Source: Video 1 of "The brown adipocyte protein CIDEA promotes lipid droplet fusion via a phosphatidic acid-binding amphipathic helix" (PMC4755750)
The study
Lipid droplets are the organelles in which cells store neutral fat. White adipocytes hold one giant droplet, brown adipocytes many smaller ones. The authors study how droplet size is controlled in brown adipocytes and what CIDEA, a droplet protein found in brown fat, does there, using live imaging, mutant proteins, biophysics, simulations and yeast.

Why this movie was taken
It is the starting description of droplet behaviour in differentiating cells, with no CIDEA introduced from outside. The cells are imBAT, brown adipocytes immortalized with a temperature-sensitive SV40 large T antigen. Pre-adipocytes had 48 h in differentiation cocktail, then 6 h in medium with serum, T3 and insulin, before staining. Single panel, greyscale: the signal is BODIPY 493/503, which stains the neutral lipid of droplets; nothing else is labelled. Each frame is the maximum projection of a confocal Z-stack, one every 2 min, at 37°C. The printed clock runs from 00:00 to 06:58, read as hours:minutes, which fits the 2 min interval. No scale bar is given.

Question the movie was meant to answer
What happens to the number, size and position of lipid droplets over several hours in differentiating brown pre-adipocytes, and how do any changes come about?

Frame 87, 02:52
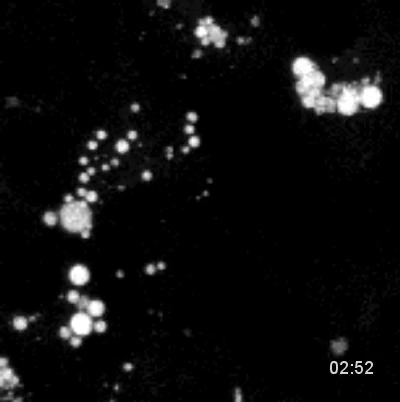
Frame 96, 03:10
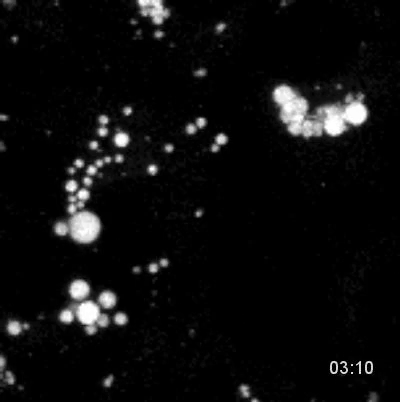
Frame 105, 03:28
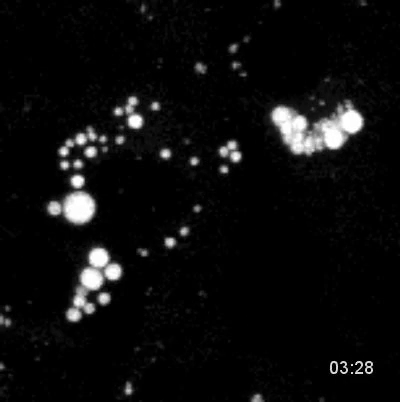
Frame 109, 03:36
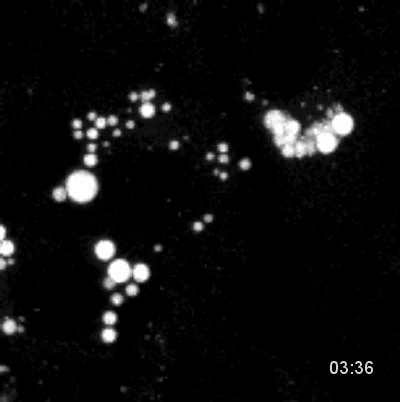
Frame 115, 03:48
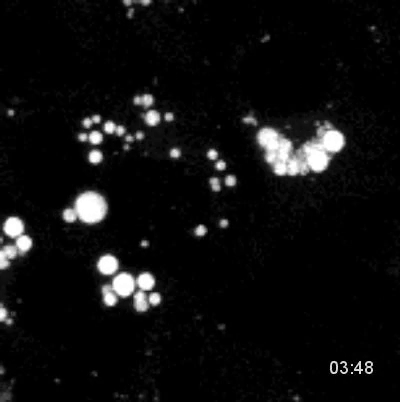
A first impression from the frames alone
A droplet isolated for about three hours keeps its size, then disappears soon after it rejoins the others. One tiny droplet stays apart from about 02:46. It can be matched from sample to sample until about 05:58 and looks roughly the same size throughout, while most of the cell's touching droplets are drained. It then moves up to the main groups, forms a brief two-lobed shape with another small droplet near 06:10, and a single small droplet ends against a large one by 06:46 and is nearly gone at 06:58. The notes treat the last free droplet only in the final half hour. If this is one droplet, it is an internal control. Without contact there is no visible synthesis, lipolysis or exchange through the cytosol; with contact, loss takes minutes. The size stability and path are seen. The identity across gaps is inferred.

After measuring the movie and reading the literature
A lone fat droplet waits, touches, then empties
One small fat droplet that drifted apart from the others in a brown fat precursor cell showed no loss of fat signal for about four hours, and then its signal disappeared within about six minutes of reaching a large droplet.

What cannot be tested here comes first. The movie shows one lone droplet and one contact event. The protein that moves lipid is not labelled, the large droplet is saturated so its gain cannot be measured, and there is no movie without this activity. The cause is therefore inferred.

What is seen is clear. During differentiation these cells merge many small droplets into a few large ones. When a chain of droplets breaks at frame 82, one small droplet is left alone. It can be followed in every frame to 206, about four hours, longer than first thought. Its signal is not saturated and shows no net loss: +2% per hour overall, interval -1 to +5.5. Shorter windows give -6 to +8% per hour and the ends differ by +11%, so the size is stable to roughly ten percent, not exactly constant. Two of two neighbours that docked on a large droplet nearby lost most of their signal in 10-14 minutes while it did not; one left a small nub. The lone droplet stayed near the group for 45-50 minutes unchanged. It then touched the large droplet at frame 206 and went from 4533 to 3322 to 2298 to undetected by frame 208. Nothing of its brightness came off again in the remaining hour. The brief two-lobed shape at 06:10 was not a meeting with another droplet.

The interpretation stands in its narrow form: for this droplet, loss began only with contact. Its wider form does not stand. Net stability does not show that synthesis and lipolysis are absent, and other droplets in the field seemed to gain signal: a nearby pair by 22 and 40% in an hour, and another lone droplet by about 27% per hour. Focus could explain this, but so could growth. Nor does contact always bring loss in minutes. The pair showed no donor loss, a satellite beside a giant droplet halved and then stayed level, and packed clusters in other cells persisted for hours.

The paper already says that lipid passes from small to large droplets in contact, and that docking alone is not enough. Its Figure 1A shows this droplet, unmarked, and stops just before contact. Cidec-driven transfer in touching pairs has since been measured in HeLa cells (PMC9989828). The 2011 paper on contact-site exchange could not be read. What is left is one well-tracked before-and-after trace: a useful illustration of a known process.

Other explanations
1. Different droplets replaced one another: about 3%. Every-frame track, stable signal, five long steps checked by eye.
2. Final disappearance is hiding over or under the saturated droplet in the projection: about 7%. Signal steps down (4533, 3322, 2298, none) and nothing of its brightness re-emerges in 34 frames while the big droplets move and separate. It could still remain docked and hidden, because only Z-stacks would show it.
3. Stability is a product of dye or focus: about 10%. Window slopes of -5.7 to +8.0%/h show that drift in this signal is real; it can hide a slow gain or loss of that order.
4. Balanced synthesis and lipolysis instead of neither: cannot be told apart here; it is compatible with the main explanation.
5. Local lipolysis on contact instead of transfer: about 3%; untested, since acceptor gain is not measurable.

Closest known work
Nearest opened: PMC9989828 (passages): Cidec in HeLa cells; droplet volumes tracked through contact and transfer; exponential, with smaller donors accelerating more. Same: small-to-large transfer at contact. Differs: overexpressed Cidec, touching pairs; the passages read show no free droplet followed before contact.
PMC4755750 (source, opened): same cell and mechanism; lone droplet pictured, not discussed.
PMC3237475 (passages): clustering precedes fusion; touching droplets without FSP27 do not fuse.
PMC6468517 (review, passages): cites the same field.
Gong et al. 2011 (PMC3241734): not in the open collection, unread, and by its title probably the closest precedent.
Left as new: one quantified before-and-after trace of a free droplet in a differentiating brown pre-adipocyte.

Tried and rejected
A 12 px tracking gate lost the droplet at whole-field jumps. Tracker swap at 182-187, corrected by eye. Raw intensity after frame 196 was contaminated by the big droplet's halo; replaced by radial-profile subtraction, and frames 198-205 also agree with a plain measure (3918-4379). The neighbour curve plotted in a check joins values from the two docked neighbours and is not used. The first satellite measure caught other droplets; redone, contaminated again after about frame 144. The left-cell lone droplet is not separable before frame 184. Acceptor gain is not measurable. Dropped on re-check: 'essentially zero net balance' as a general claim, and the claim that neighbours vanish completely (one leaves a nub).

